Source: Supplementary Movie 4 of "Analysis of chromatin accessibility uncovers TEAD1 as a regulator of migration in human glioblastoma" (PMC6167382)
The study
The authors work with low-passage, patient-derived human glioblastoma cells, knock out the transcription factors TEAD1 or TEAD4 with CRISPR-Cas9, put selected genes back with lentivirus, and test growth and migration in culture and in mouse xenografts.

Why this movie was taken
It belongs to a set of spheroid dispersion assays comparing sham cells, TEAD1-knockout cells and knockout cells overexpressing one gene. Here the cells are TEAD1 knockouts infected with lentivirus for AQP4, a water channel (line G-13063 in the matching figure). Spheres grown for a week in low-adherence conditions were placed on poly-D-lysine, with laminin in the matching figure, in serum-free medium without EGF or bFGF. Single panel, greyscale, apparently transmitted light, with no fluorescent marker. Live imaging on an In Cell Analyzer 2200, about one image per hour, 30 images, described as 0 to 30 h. No clock or scale bar is visible in the frames supplied.

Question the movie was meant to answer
How do spheroids of TEAD1-knockout cells overexpressing AQP4 behave over time on the substrate, and how far, if at all, do their cells spread?

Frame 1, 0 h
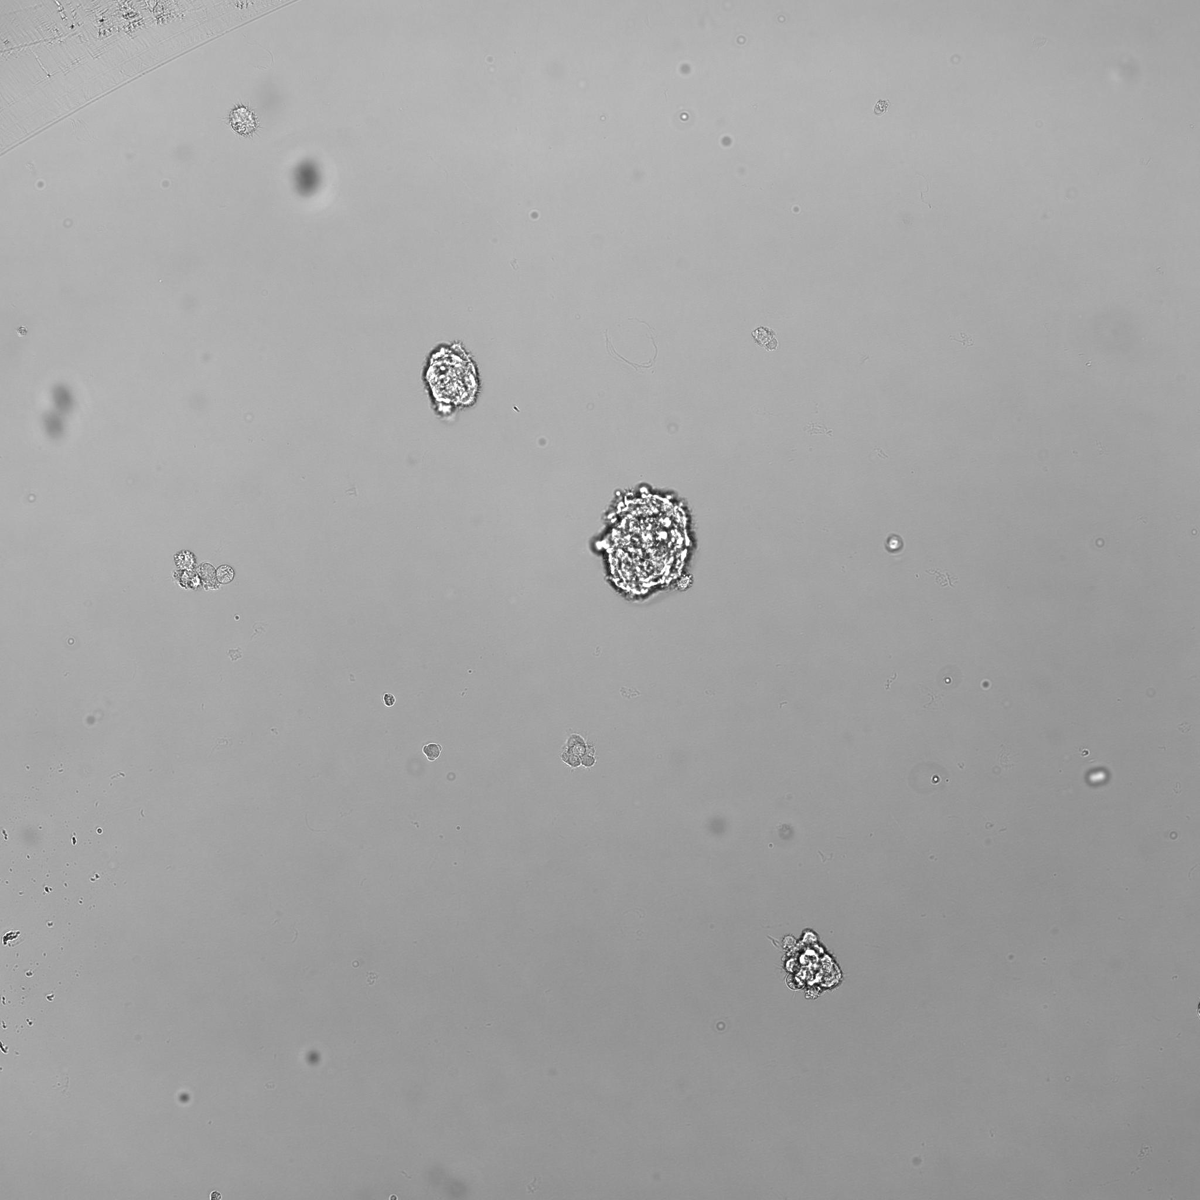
These glioblastoma cells have spent a week without a surface to hold, so they stick to one another as spheres, and the movie asks whether they will trade that cohesion for attachment to a substrate and crawl outward. Poly-D-lysine binds the negatively charged cell surface, while laminin, if present here as in the matching figure, would engage integrins and give actin-driven protrusions something to pull on. With EGF and bFGF left out, dispersal should depend more on the cells' own motility program. TEAD1, a DNA-binding partner of YAP and TAZ, is missing from these cells, and lentiviral AQP4 has been added. In astrocytes, AQP4 speeds water flow across the membrane and is thought to ease the fast shape changes of migration, perhaps by letting water swell the leading edge [PMC6904420], so it could bypass part of the TEAD1 loss.

At the start the cells are still in their aggregated state. Three spheres are compact, the largest densely packed with a scalloped margin where individual round cells bulge out. Small clusters nearby, including a handful of spherical cells touching one another, show that these cells have not flattened either. Fine bristles on the smallest sphere's margin, probably short filopodia, are the only protrusions. No cell has flattened or moved onto the bare substrate, giving a clean baseline. AQP4 itself is unlabelled, so its level and location cannot be read here.

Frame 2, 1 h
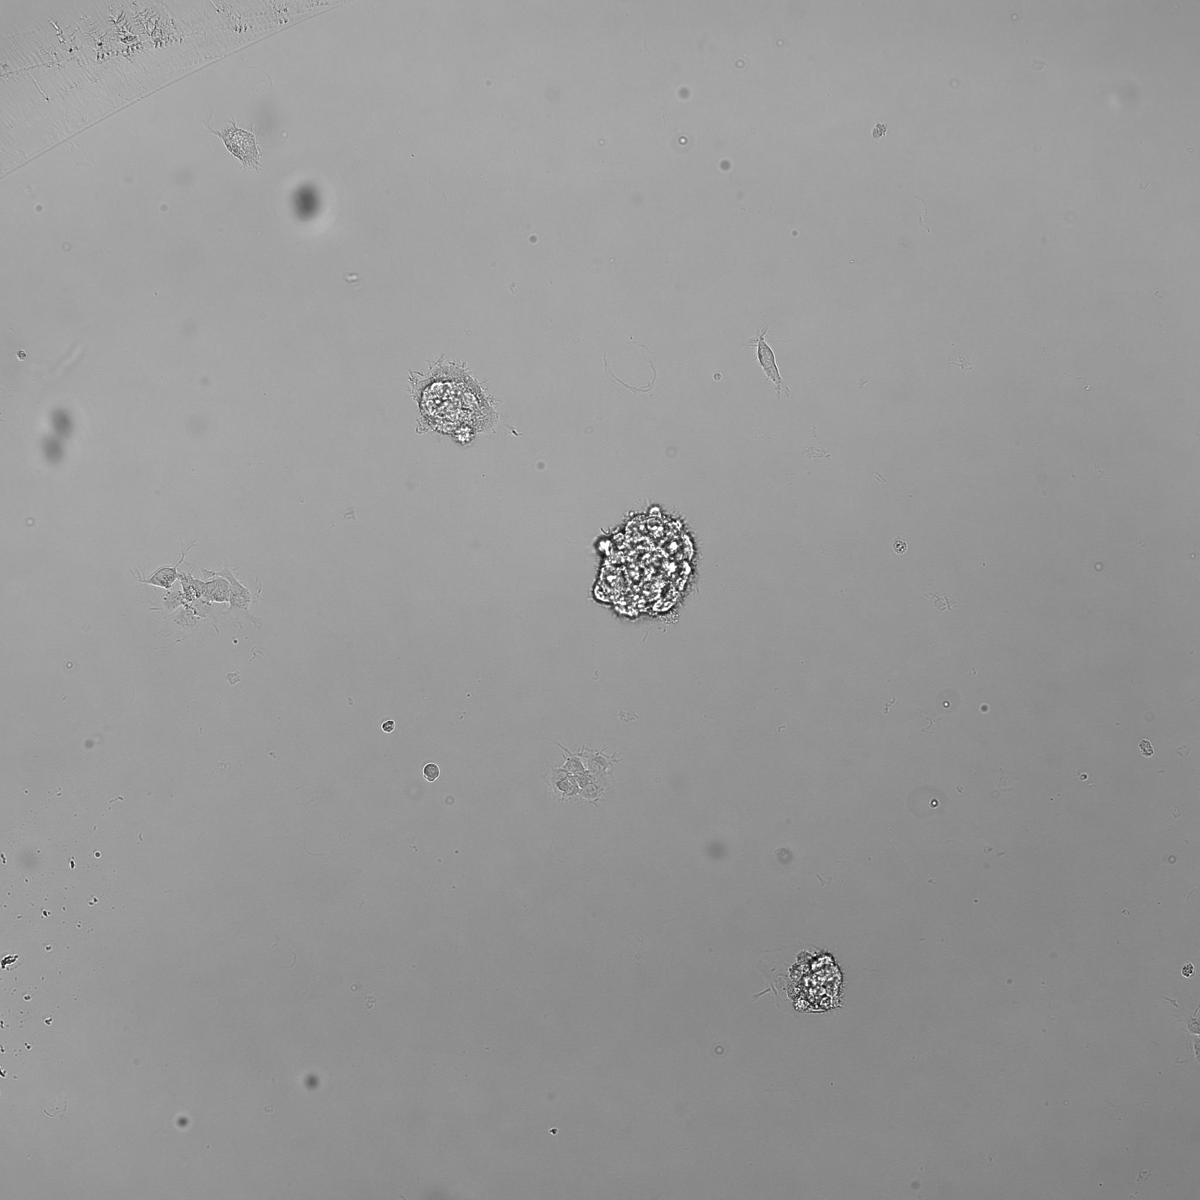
Within an hour, the cells have begun to swap cell-cell cohesion for attachment to the substrate, and those with the most exposed surface respond first. Round cells in the small clusters have flattened and put out fine, filopodia-like processes while mostly still touching one another. One isolated cell or tiny clump has become a spindle with a process at each end, an early sign of polarity. The mid-sized sphere has spread a thin, spiky skirt around its thick core, whereas the largest has only a short fringe, probably because few of its cells touch the surface and the rest remain held by neighbours.

This speed suggests that existing actin and adhesion proteins are driving protrusion as the membrane grips the coating. It shows that losing TEAD1 does not prevent early spreading in these AQP4-infected cells, but AQP4's contribution cannot be judged without the knockout control. A few single cells stay round, and no cell has clearly migrated away from a sphere.

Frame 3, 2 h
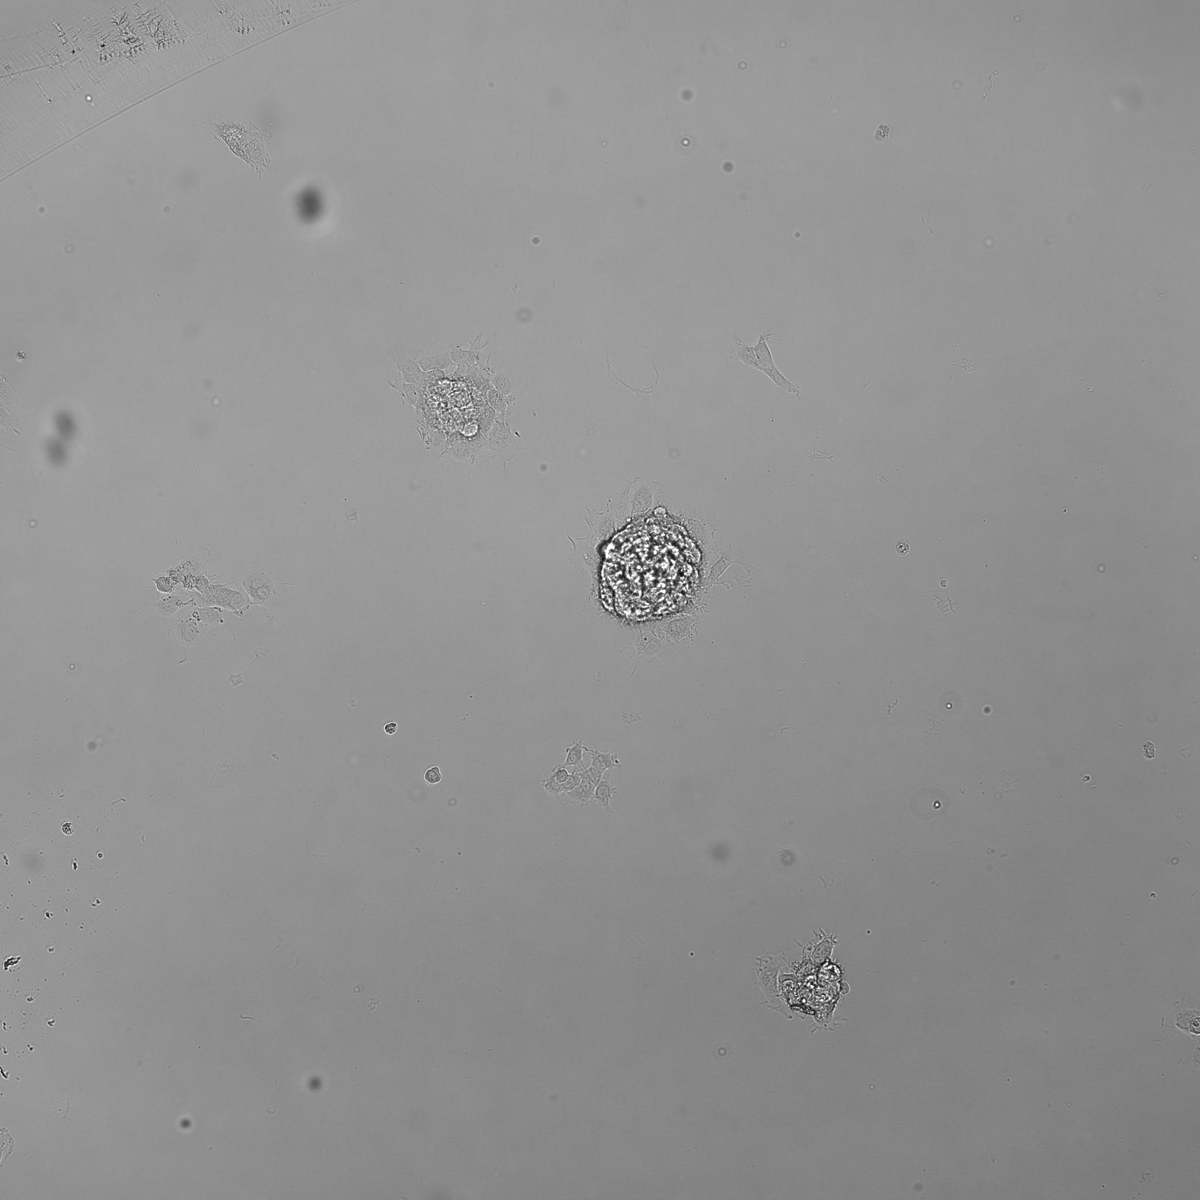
The spheres are now releasing cells onto the substrate from the base outward, so attachment is turning into the first step of dispersal. Around the mid-sized sphere, the skirt has resolved into separate flattened cells with spiky outer edges. Its core looks thinner, as if cells are being drawn down into the spreading layer. The largest sphere, which had only a fringe, now has several flat cells around its base while its core stays thick, supporting the idea that cells in contact with the surface go first. The smallest sphere spreads unevenly, mainly on two sides.

Most of these cells still touch their sphere, so traction is probably working against remaining cell-cell adhesion. Protrusion is also reversible: in one loose cluster, a cell has lost its long processes and rounded up while neighbours shift apart. The lone spindle has spread enough to show at least two adjoining cells, one flat and one drawn out, so it was a tiny clump rather than one polarised cell. At least one single cell remains round, perhaps poorly attached or less viable.

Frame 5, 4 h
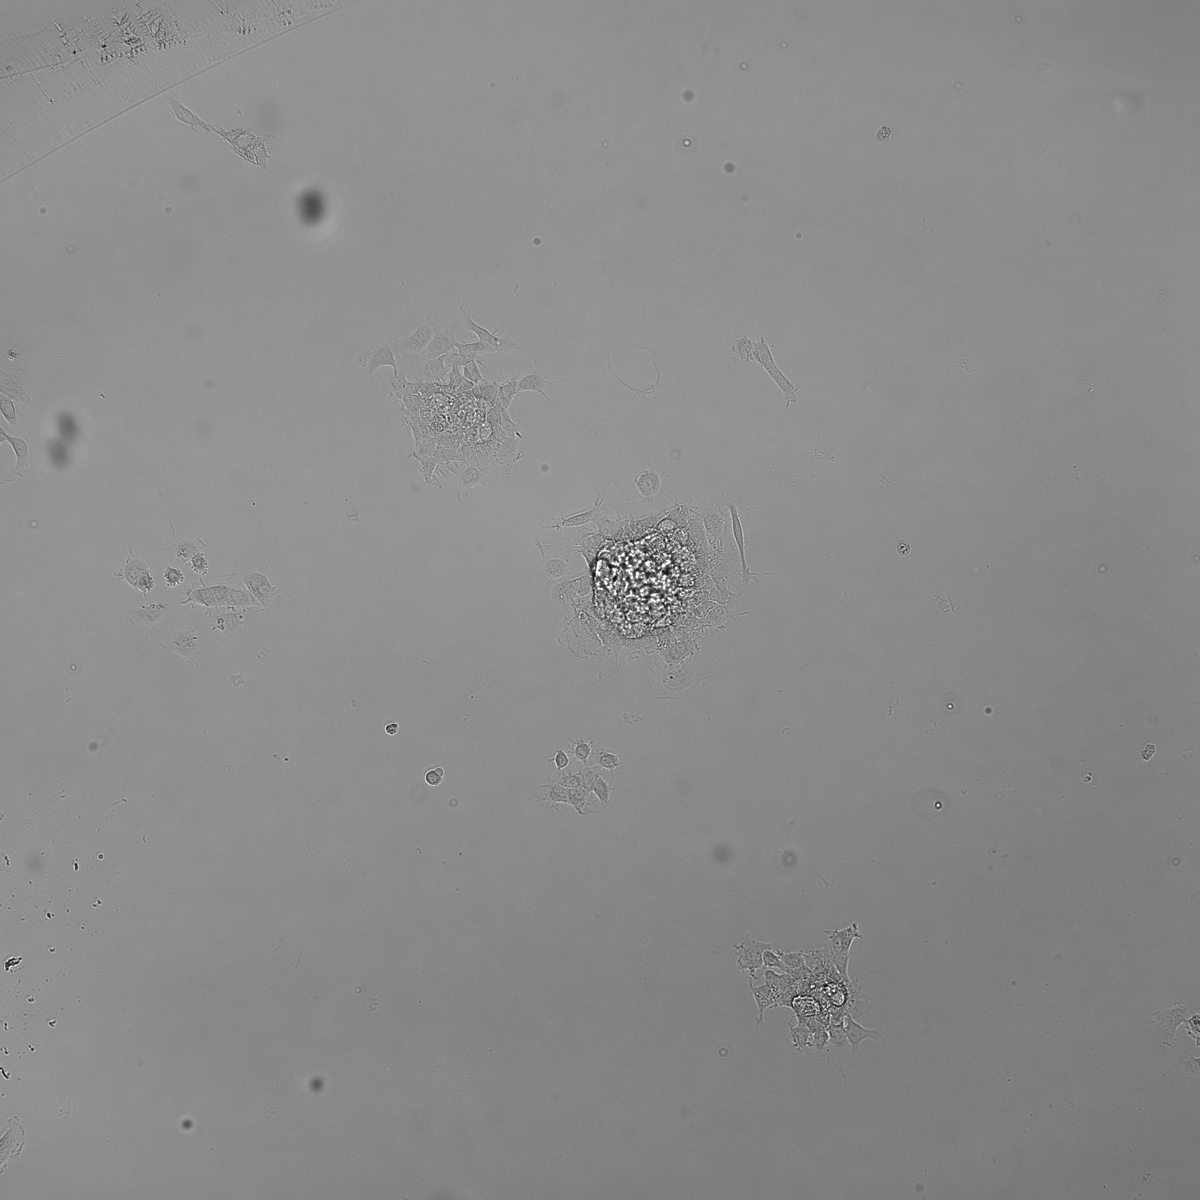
The balance has tipped from spreading in contact to actual dispersal: traction now overcomes cohesion for the outermost cells. By 3 h, a narrow spindle lies beside the largest sphere and a cell has left the mid-sized one. By 4 h the spindle has lengthened at both ends, and several cells sit apart from or only loosely linked to their spheres, still within about a sphere's width.

Sphere thickness seems to set the pace. The smallest has collapsed almost to a single layer with a few rounded cells on top, and the mid-sized core has thinned as cells advance mostly on one side. The largest keeps a thick core above a broader apron, probably because its upper cells must first reach the substrate. The loose cluster is also scattering, though some separated cells have contracted into spiky, rounded forms, so detachment does not guarantee sustained migration.

The isolated pair stays joined, one member stretched and the other compact, with no net departure from its starting place. AQP4's share still needs the knockout control.

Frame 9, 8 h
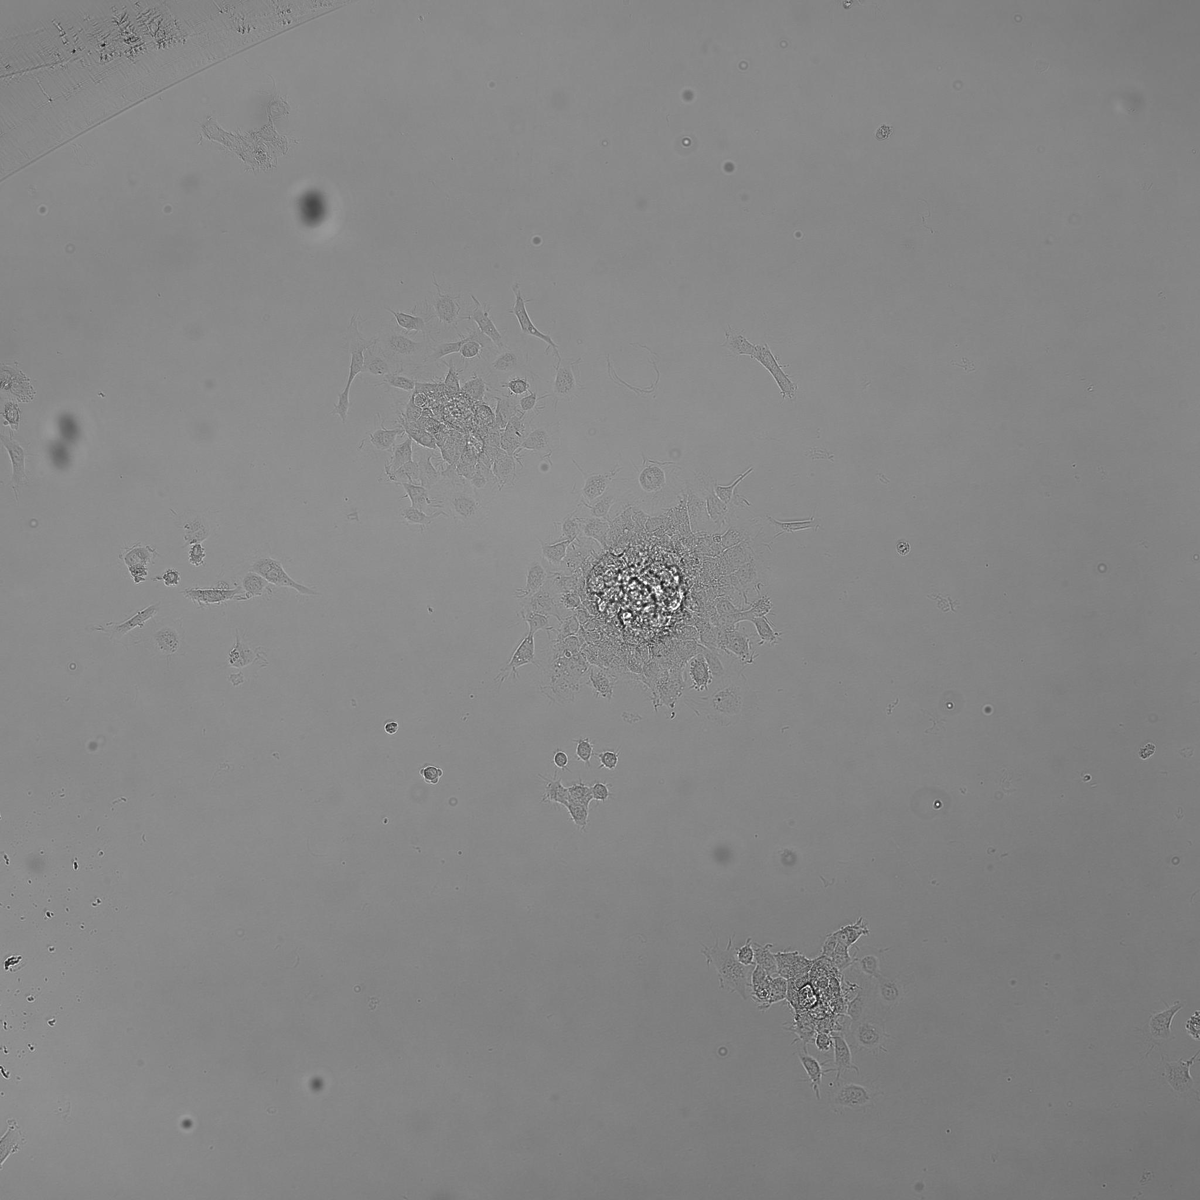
Dispersal is now becoming radial, and the escaped cells are already dividing. The narrow spindle that left the largest sphere by 3 h rounds into a smooth ball at 5 h, is a waisted doublet at 6 h and is two respreading cells at 7 h, one of which heads outward. That sequence fits mitosis and cytokinesis, so these TEAD1-knockout, AQP4-infected cells can cycle without added growth factors.

Cells leave the spheres on nearly all sides, mostly one by one. The mid-sized sphere leads: its outermost cells keep advancing, its lower side has joined in, and gaps have opened in the thin remnant. The largest sphere's thick core has lost roughly a quarter of its starting area while its apron widens into distinct flat cells, consistent with upper cells slowly feeding the base.

Crowding and contact inhibition of locomotion probably help steer cells toward free substrate; in keeping with that, the isolated pair has barely moved. In the cluster below the largest sphere, some cells stay rounded and spiky instead of scattering. The smallest sphere, though thin, stays more cohesive than the mid-sized one, so adhesion as well as thickness probably sets the pace. One cell on its flank is covered in bleb-like bulges at 6 h and flat again by 8 h, an early sign of reversible cortical contraction.

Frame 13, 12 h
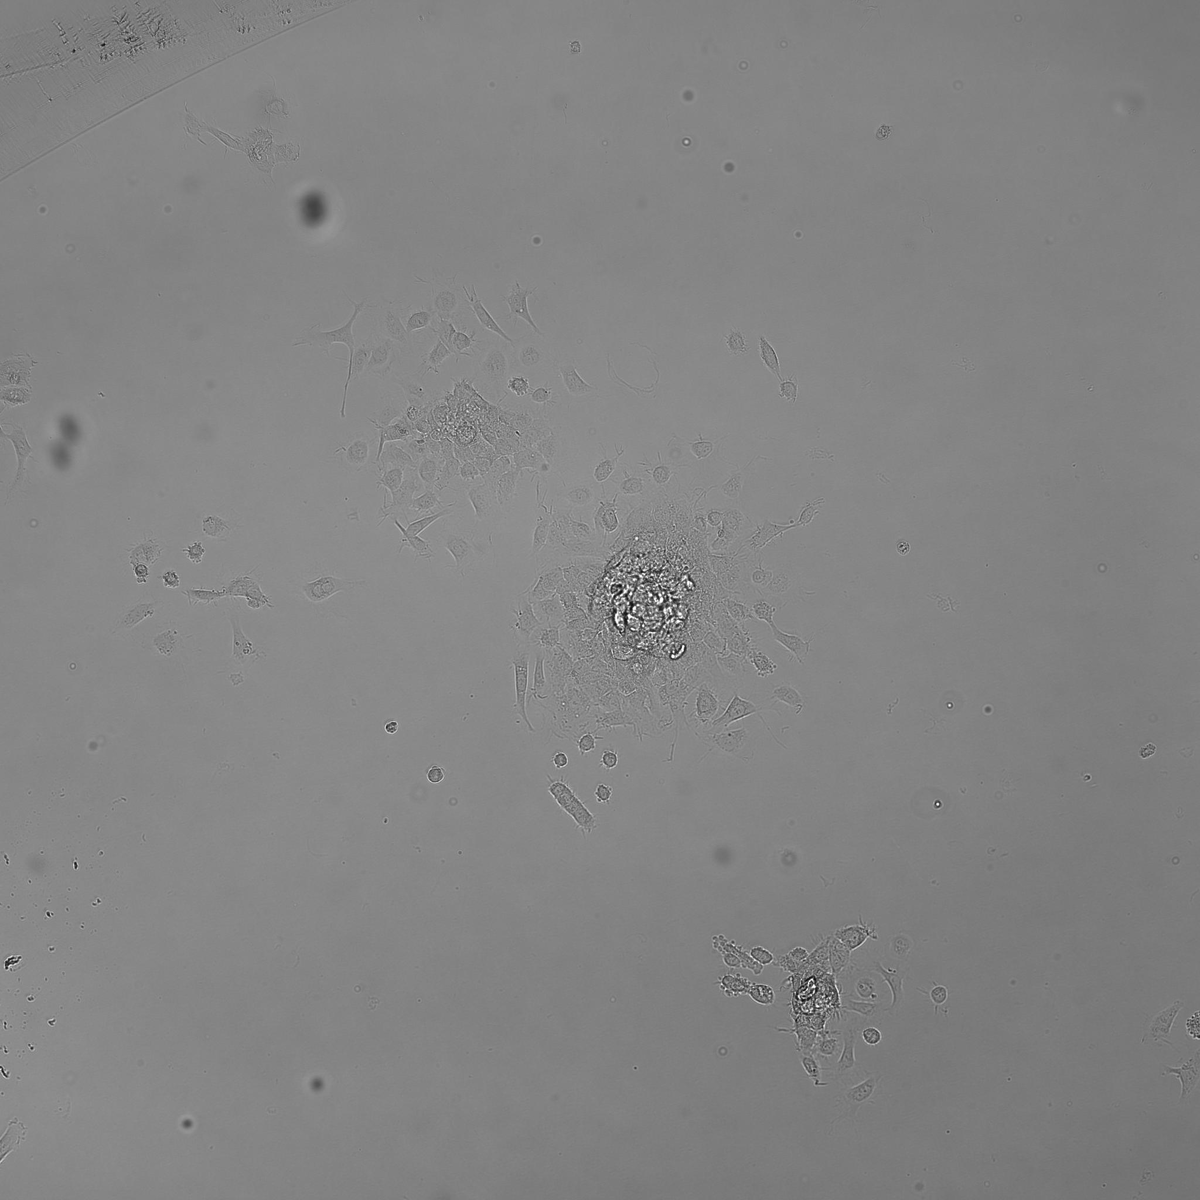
Dispersal continues, but escape and cohesion now pull differently in each colony. The largest sphere's apron widens on most sides and more elongated cells line its edge, while its core loosens without shrinking. Much of this gain therefore probably comes from cells already on the substrate moving apart. The core has also slid, by about a third of its original width since 0 h, toward the side with the broadest apron, so the spreading sheet may be towing it. The mid-sized sphere's upper front advances little, but its lower side pushes out, so the two colonies nearly meet; contact inhibition has not yet visibly kept them apart.

In the smallest sphere, cells on one flank stretch into strands by 10 h, then break away as two contracted groups edged with bleb-like bulges, suggesting that actomyosin tension outcompeted their links to the core. Opposite them, cells leave singly, and one of these has become a smooth ball by 12 h. Below the largest sphere, rounded cells stay put for four hours while their flattened neighbours draw into a compact rod, so contractility can also hold cells together.

The isolated "pair" now shows three bodies. No rounding comes before the split in these hourly images, so a hidden third cell is more likely than a division.

